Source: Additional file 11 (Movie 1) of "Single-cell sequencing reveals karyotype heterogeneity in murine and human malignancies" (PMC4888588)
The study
The authors use single-cell whole genome sequencing to count chromosomes in individual cells of mouse T-cell lymphomas and human B-cell leukaemias. The mouse tumours arise in animals whose T cells carry a truncated Mps1, a kinase of the spindle assembly checkpoint, together with loss of p53 (Mps1; p53; Lck-Cre).

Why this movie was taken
Sequencing is an endpoint measurement, so the authors also filmed living cells from a line derived from an endpoint tumour (line 1, T302; the caption itself says only "a T cell"). Cells express H2B-GFP, which labels chromatin (shown in grey). Single panel, 100x DeltaVision microscope; the related still in the paper is a deconvolved maximum projection, and the movie is probably the same. The printed clock runs from 0 to about 89 min over 90 frames, so about 1 min per frame, although the methods state 2-min intervals. Scale bar 6 µm.

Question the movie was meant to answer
How do the chromosomes of these lymphoma cells behave during cell division, and is the division normal or not?

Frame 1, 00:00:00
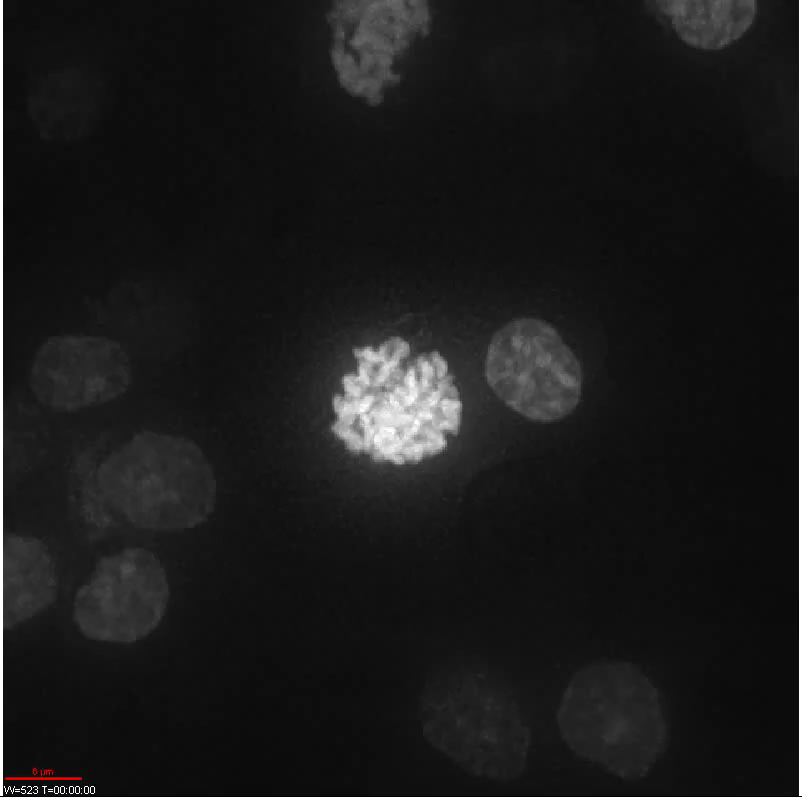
The central lymphoma cell has entered mitosis and is in late prophase or prometaphase. Its H2B-GFP-labelled chromatin has condensed into short, thick chromosome arms, packed into a ragged mass about 10 µm across with no metaphase plate yet. The nuclear envelope and spindle are unlabelled, so I cannot say whether the envelope has broken down; the notch at one edge may mark a spindle pole, but that is a guess.

Normally, microtubules capture the paired kinetochores of each chromosome and bring them to the spindle equator. Unattached kinetochores recruit Mps1, which drives checkpoint signalling that restrains APC/C. Only when all are attached does the APC/C trigger cohesin cleavage and anaphase. With truncated Mps1 this brake is weakened, so cells may separate chromosomes before all are correctly attached, and without p53 the aneuploid daughters are more likely to survive. The movie tests whether this line, already selected as a tumour, aligns and divides its chromosomes cleanly.

Most neighbours are in interphase, with smooth-edged nuclei, including the one beside the dividing cell, whose brighter patches are probably heterochromatin. Another cell, at the field's edge, also has condensed chromosomes, so this population is cycling. Dimmer nuclei may reflect lower H2B-GFP expression, less compaction or a different focal depth.

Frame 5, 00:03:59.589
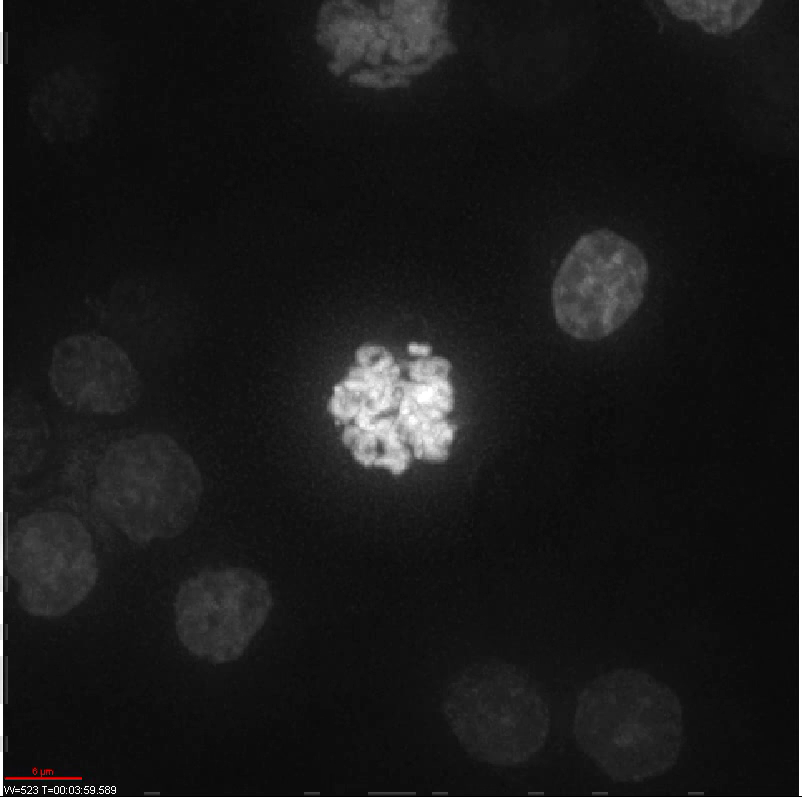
The central lymphoma cell is now in prometaphase, its condensed chromosomes sorting into clusters around chromatin-poor channels. Within two to three minutes, the earlier notch deepens into a cleft running through the H2B-GFP mass, and loops of chromatin surround dark gaps. Probably the nuclear envelope has broken down and spindle microtubules now occupy these spaces, pushing arms aside as they capture kinetochores; this supports the spindle reading of the notch, though the spindle is unseen. More than two poles could also divide chromatin this way, so clusters alone don't show a normal spindle.

This is not anaphase: the mass keeps its roughly 10 µm width, and no two sister sets move apart. One short chromosome, or chromosome fragment, sits detached at the cleft's mouth; it may simply await capture and congression.

The mitotic cell at the field's edge also loosens into distinguishable arms. The interphase neighbour moves about 8 µm away while others shift differently, suggesting loosely attached or motile cells rather than stage drift.

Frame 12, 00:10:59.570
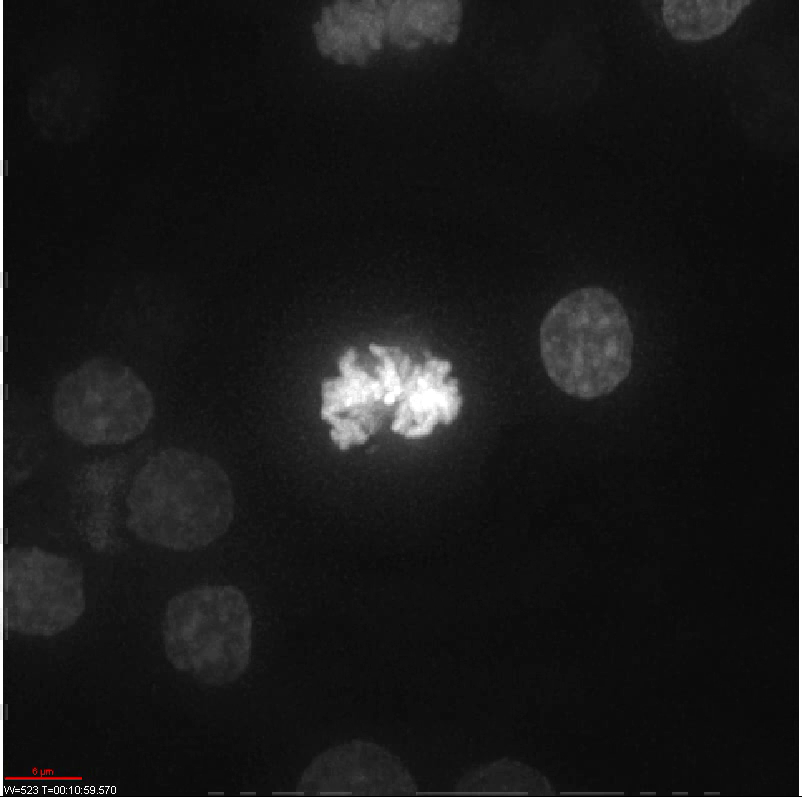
The central lymphoma cell is gathering its chromosomes toward an equator but has not formed a flat metaphase plate. For about two minutes its H2B-GFP mass stays rounded; then, by 8 min, it shortens along one axis into a broad, indented band, now about 11 by 8 µm. Spindle microtubules and kinetochore motors are probably driving this congression, with poles facing the indented sides.

The detached chromosome stays outside until about 6 min and is no longer separate by 8 min. It has probably been captured and brought in, though projection could hide it behind the others.

The band keeps changing without settling, and now has two bulky lobes joined by a thinner bridge, with arms projecting outward. A tilted chromosome ring around a bipolar spindle could look like this, as could a branched plate on a multipolar one. The lobes are not anaphase sets: they stay connected and have barely moved apart. Whether the weakened checkpoint lets this cell divide before full alignment is still open.

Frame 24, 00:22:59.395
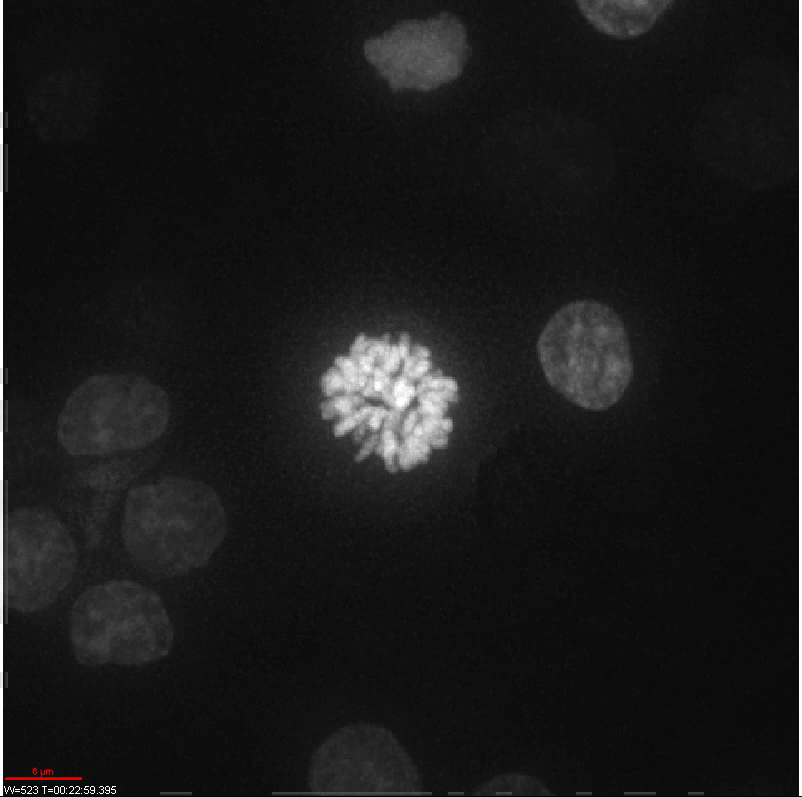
The central lymphoma cell has arranged its chromosomes into a rosette, with short arms radiating outward around a crowded centre, as expected when a chromosome ring is viewed down the spindle axis. Its two-lobed mass first becomes a broad band with roughly parallel arms by about 15 min, then opens gradually into a disc about 11 µm across by 23 min. The spindle has probably rotated toward the viewing axis. Mouse chromosomes are telocentric, so inward-held centromeres with trailing arms would give this pattern. This favours the tilted-ring reading over a branched multipolar plate, but with poles and kinetochores unlabelled, attachment errors would go unseen.

The sisters have not separated in the 23 min filmed. In human HCT cells, inhibiting Mps1 cuts the time from envelope breakdown to furrowing from 22-26 to about 10 min (PMC2858645), so the wait here argues against complete checkpoint loss but does not show an intact checkpoint.

The other mitotic cell divides first. At about 16 min one set of its chromatids stands apart with long arms trailing toward the field's edge, as in an anaphase set led by its centromeres; the sister set must lie out of view. The arms are mostly drawn in by 21 min, and by 23 min the set is one compact mass.

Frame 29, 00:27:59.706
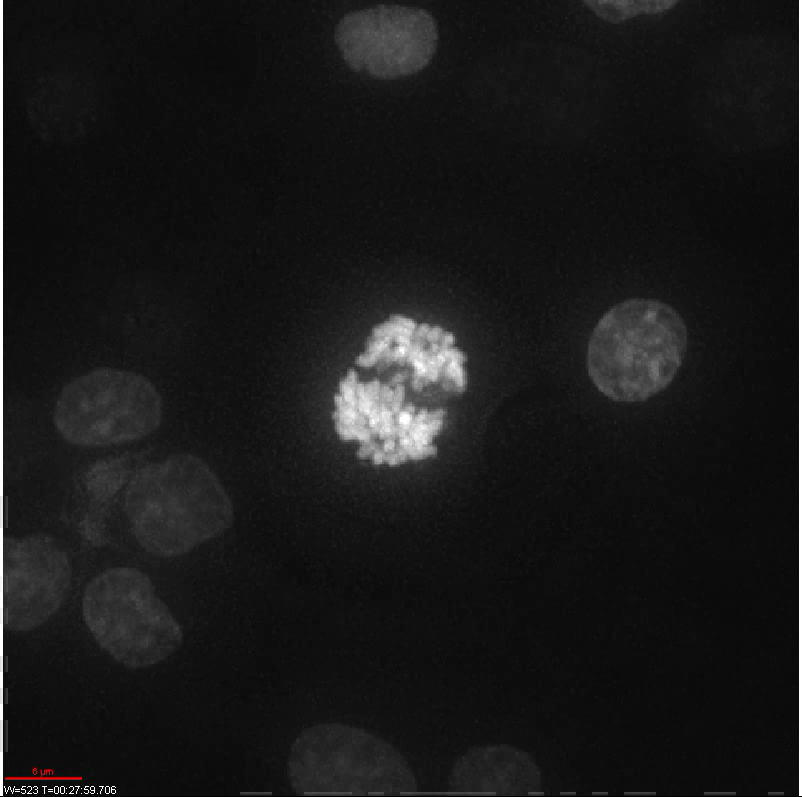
The central lymphoma cell has entered anaphase: its sister chromatids are moving apart as two sets. The chromosome rosette persists to about 26 min, looks more finely divided at 27 min, and by 28 min has split into two opposed masses with a gap of only 1-2 µm. The finer texture may be the first sister separation seen nearly end-on, with the spindle then tilting to reveal the gap. This abrupt split fits switch-like APC/C activation, separase cleaving cohesin and spindle forces pulling the sisters apart. Two sets support a bipolar spindle.

Separation is not clean yet: dimmer chromatin spans part of the gap. It could be trailing arms, lagging chromosomes, a bridge or overlap of tilted sets, and only persistence as the sets move apart would point to missegregation. The cell did form an ordered rosette first, but one misattached chromosome could have escaped a weakened checkpoint unseen.

The other dividing cell's visible daughter is already rebuilding a nucleus. By 27-28 min, about 12 min after its own anaphase began, its chromatin has rounded into a smooth-edged oval with an even texture, as expected once a new envelope encloses it, though the envelope is unlabelled.

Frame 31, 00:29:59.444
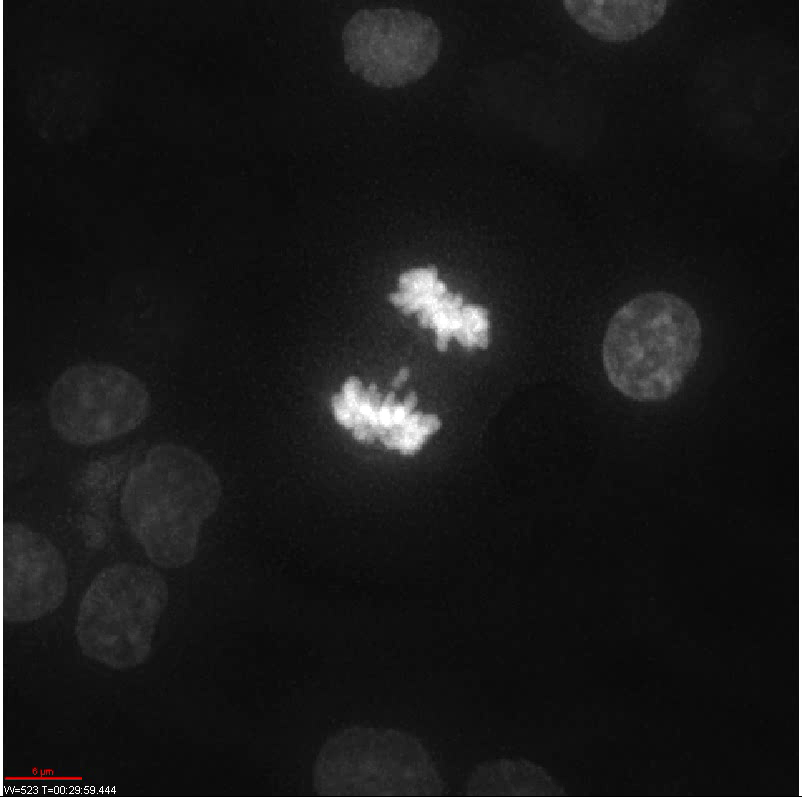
The central lymphoma cell is pulling its sister chromatids apart in anaphase, but one chromosome lags. The two H2B-GFP-labelled sets go from about 5 µm apart, centre to centre, to roughly 8 µm by 29 min and nearly 10 µm by 30 min. Shortening kinetochore fibres and spindle elongation probably both contribute; tilt affects these projected distances. Each set flattens into a narrow bar with arms trailing into the gap, fitting telocentric chromosomes led by their centromeres.

Most of the dim chromatin clears from the gap, so much of it was probably overlap or trailing arms. At 29 min a short rod lies between the sets, touching neither; by 30 min it, or a similar rod, nearly reaches one set. A merotelic kinetochore, held by microtubules from both poles, is a likely cause. The checkpoint often misses this error even when intact, so it need not reflect truncated Mps1. Joining a set would not prove it reached the correct daughter.

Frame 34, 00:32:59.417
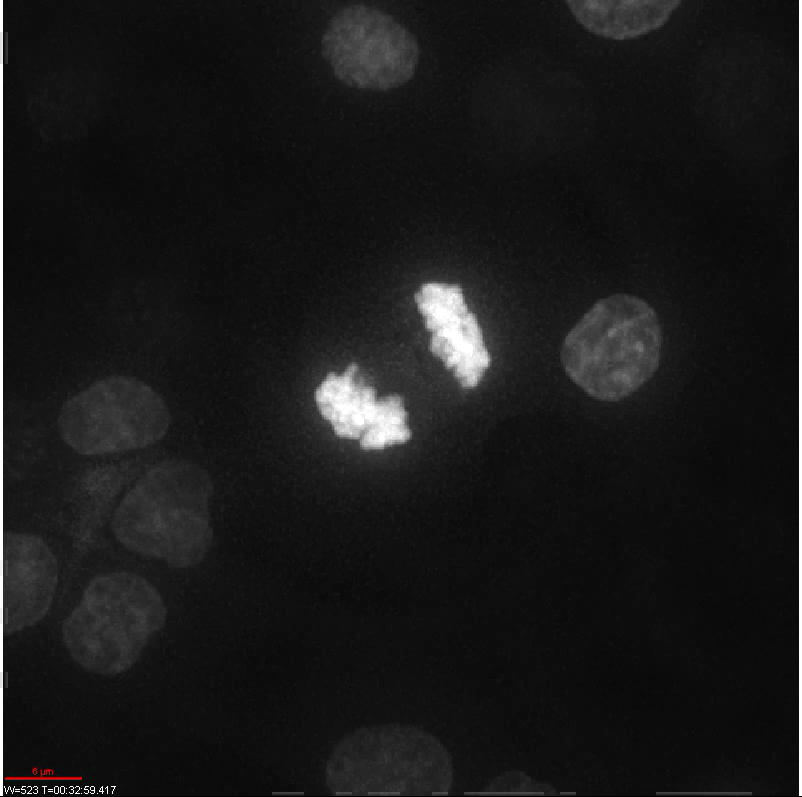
The central lymphoma cell is in late anaphase, its sister sets compacting while no longer moving measurably apart. The rod that lagged at 30 min is not distinguishable by 31 min, and the gap then stays free of visible H2B-GFP bridges or fragments. The rod probably reached the nearer set, as a merotelic chromosome can when microtubules from one pole prevail, though overlap could hide it and the movie cannot show whether that daughter is the correct one.

Both sets pull in most of their trailing arms and become denser bars, fitting the extra compaction known from other cells in late anaphase. Projected centre-to-centre distance stays near 9.6 µm, so spindle elongation has probably slowed, unless the sets are tilting out of plane. The division axis meanwhile turns by about 20° in three minutes; spindle rotation or rolling of a loosely attached cell would both do this. I see no smooth nuclear outlines yet, so nothing shows the nuclei re-forming.

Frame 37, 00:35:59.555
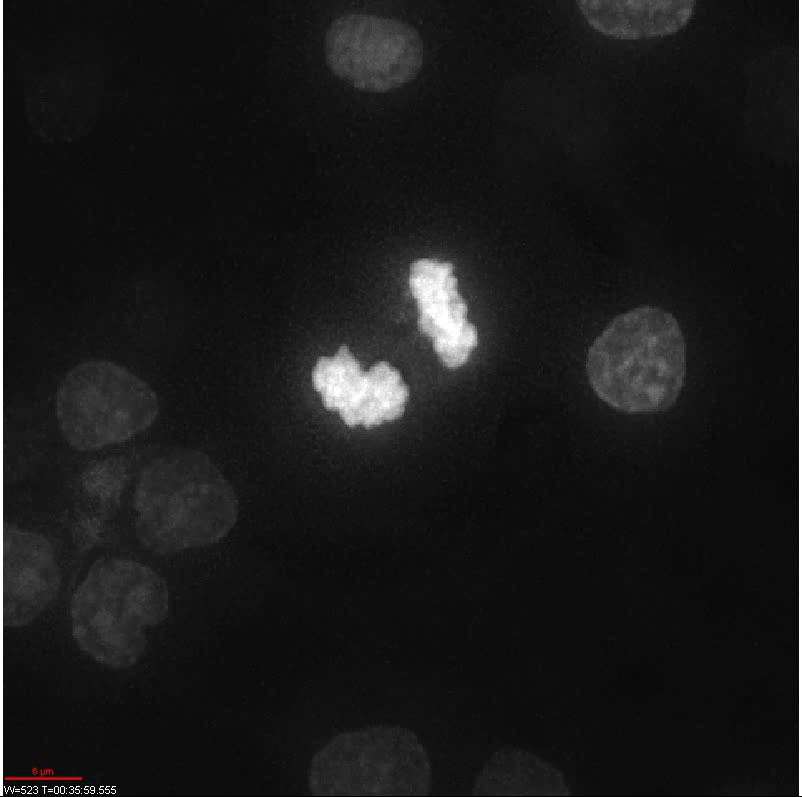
The central lymphoma cell is passing from late anaphase toward telophase, each sister set merging into a more continuous mass. Individual arms become hard to pick out as the outlines turn from jagged to rounded and lobed, and most of the trailing arms are now drawn in. In other cells, falling Cdk1 activity at this stage lets chromosomes cluster and nuclear membrane gather on them, probably the process here, but envelope is unlabelled and neither set has a smooth nuclear outline yet.

The sets stay about 9 µm apart and their axis turns only a few degrees, supporting the view that spindle elongation has slowed. One set bends into a U with its notch facing its sister; it may be a chromosome ring seen at a tilt, or peripheral arms lagging behind the centre.

No chromatin bridge crosses the gap. A very faint H2B-GFP speck seems to lie beside the straighter set from about 35 min, too dim to call a lost chromosome or fragment. Cytokinesis cannot be judged, since the cell surface is unlabelled.

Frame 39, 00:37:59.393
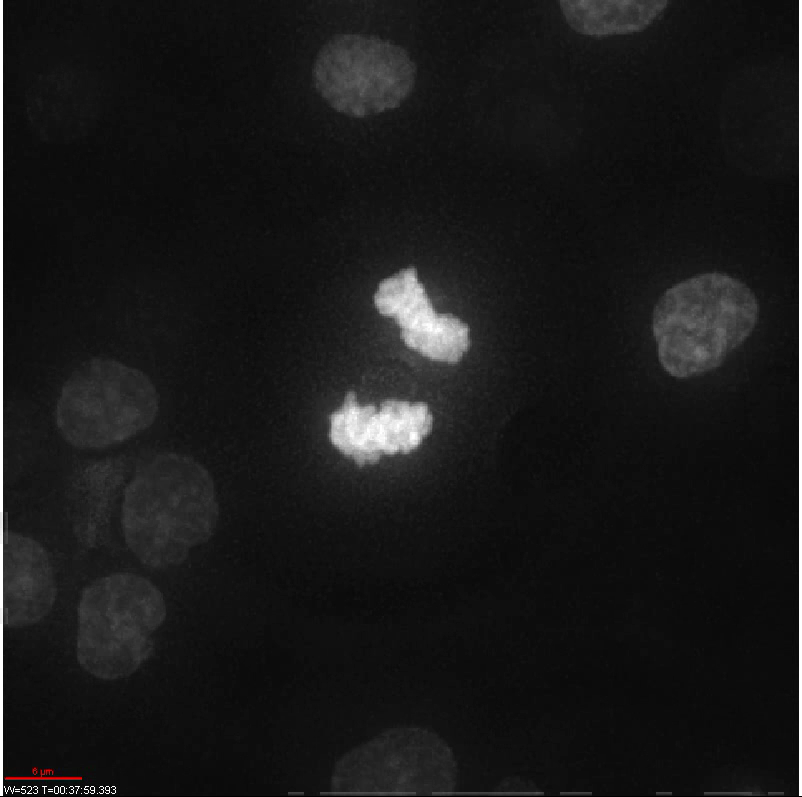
The central lymphoma cell remains between late anaphase and telophase, keeping its sister sets apart while the whole division figure swings back. The line joining them turns by about 25° in two minutes, mostly in the first and against its earlier turn, and both sets turn the same way. This suggests the cell, or its whole spindle, is rocking as a unit rather than one set being pulled off course. Projected separation stays at 9.0-9.3 µm, so there is no clear new elongation.

The straighter set narrows at its middle into two joined lobes, while the U-shaped set flattens into a broad band. Rotating chromosome rings or discs could look like this, so the waist need not mean chromatin is splitting. One short arm on the band still points toward the sister set, probably a late-retracting arm.

Very faint, mottled signal lies in the gap, where the earlier speck can no longer be singled out. It may be diffuse H2B-GFP or out-of-focus material; no condensed bridge is visible. Neither set has a smooth nuclear outline yet.

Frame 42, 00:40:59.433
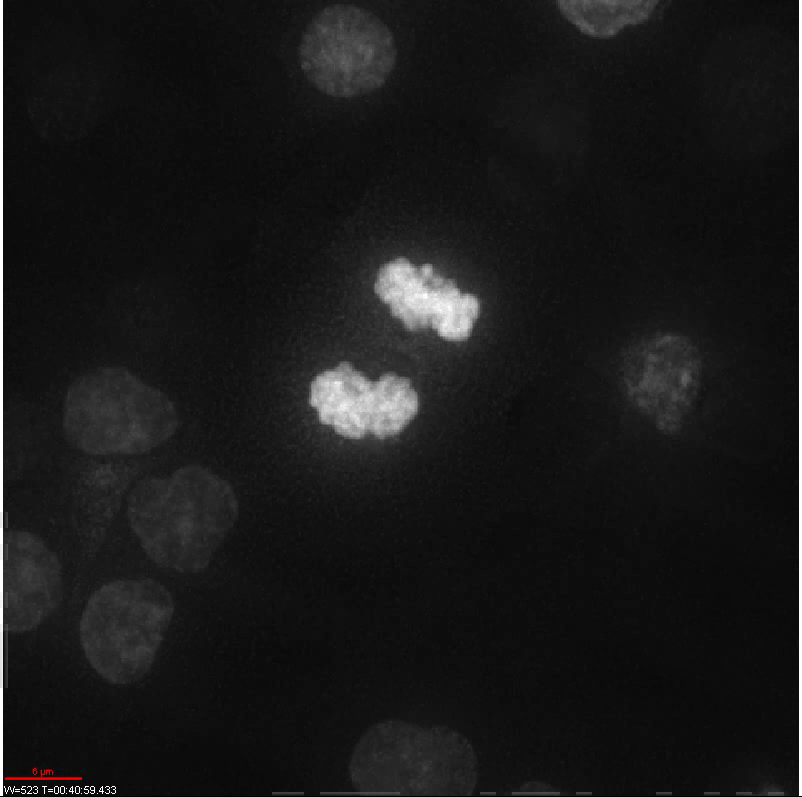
The central lymphoma cell continues toward telophase, drawing its two sister sets into rounded, lobed masses without separating them further. They stay about 9-9.5 µm apart while their axis turns back by about 10°, so the whole figure rocks rather than turning steadily and spindle elongation seems finished or stalled. One set shortens its remaining sister-facing arm and forms a notched crescent; the other loses its narrow waist and broadens, so that waist was probably a viewing effect rather than splitting chromatin. About 13 min after anaphase onset neither outline is smooth, whereas the other dividing cell's visible daughter already looked smooth at that age.

A small knob appears by 39 min on the pole-facing side of the broader set and is nearly flush by 41 min. It may be a loosely packed chromosome end. Faint curved lines cross the gap mainly at 39 min; similar faint loops lay beside the cell before anaphase, so they do not establish a chromatin bridge.

An interphase neighbour pushes out a roughly 2 µm nuclear lobe in its direction of travel, probably deforming as the cell crawls. By 41 min it looks smaller and blurred, probably from leaving focus.

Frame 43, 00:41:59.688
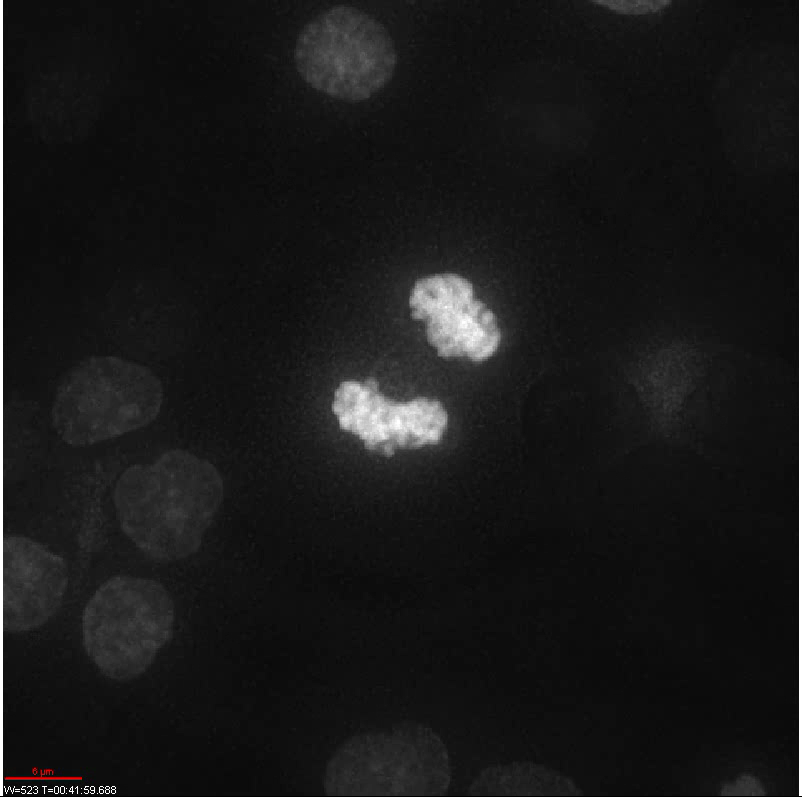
The central lymphoma cell keeps its sister sets about 9.5 µm apart, but they are no longer turning as a matched pair. The line joining them hardly turns this minute, while one set pivots by roughly 15° and the crescent-shaped set by much less, so the two now lie closer at one end than at the other. Until now the figure mainly rotated as a unit; this may mean the spindle midzone is holding the sets less rigidly, or that the daughters are beginning to move separately. Tilt in projection could do the same, and the cell surface is unlabelled, so this is not evidence of cytokinesis.

Both sets also shift together by about 2.5 µm while other nuclei move less and in different directions, so the cell itself is moving.

The pivoting set looks rounder and the crescent thinner and longer. Small knobs remain on both, including one facing the sister. No bridge or smooth nuclear outline is visible.

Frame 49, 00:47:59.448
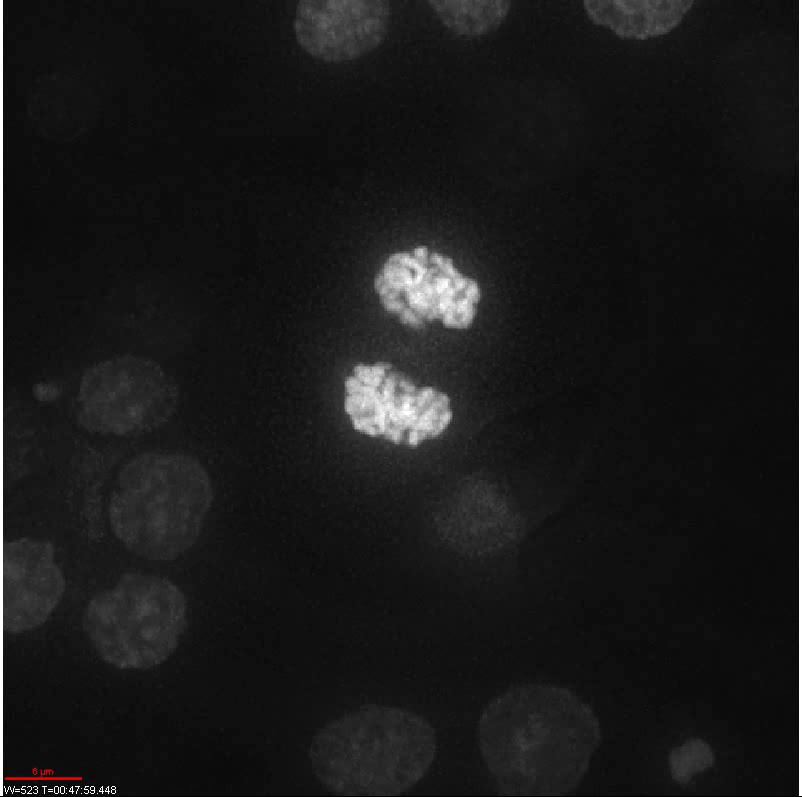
The central lymphoma cell is probably in telophase, its two chromosome sets turning independently and perhaps starting to loosen. Around 43-44 min they lie nearly at right angles, then turn back to almost parallel by 46-48 min. This strengthens the idea that the midzone no longer holds them rigidly, as would happen if cytokinesis is dividing the cell, but no furrow is visible. Their centres stay about 9.5-10 µm apart.

One set opens into a broad disc at 45 min and the crescent widens by 47-48 min, so the bars and crescents were largely discs or rings seen edge-on. H2B-GFP now shows cord-like strands with dark gaps, which could mean early decondensation or simply a face-on view. About 20 min after anaphase onset, neither set has a smooth nuclear outline, although the other dividing cell's visible daughter, filmed under the same light, had one after about 12 min. That makes this cell slow, for an unknown reason.

I see no bridge or lagging chromosome. At 48 min a second round nucleus moves into view beside that other daughter; it is probably the missing sister. A dim neighbouring nucleus travels about 18 µm, consistent with a crawling or drifting cell.

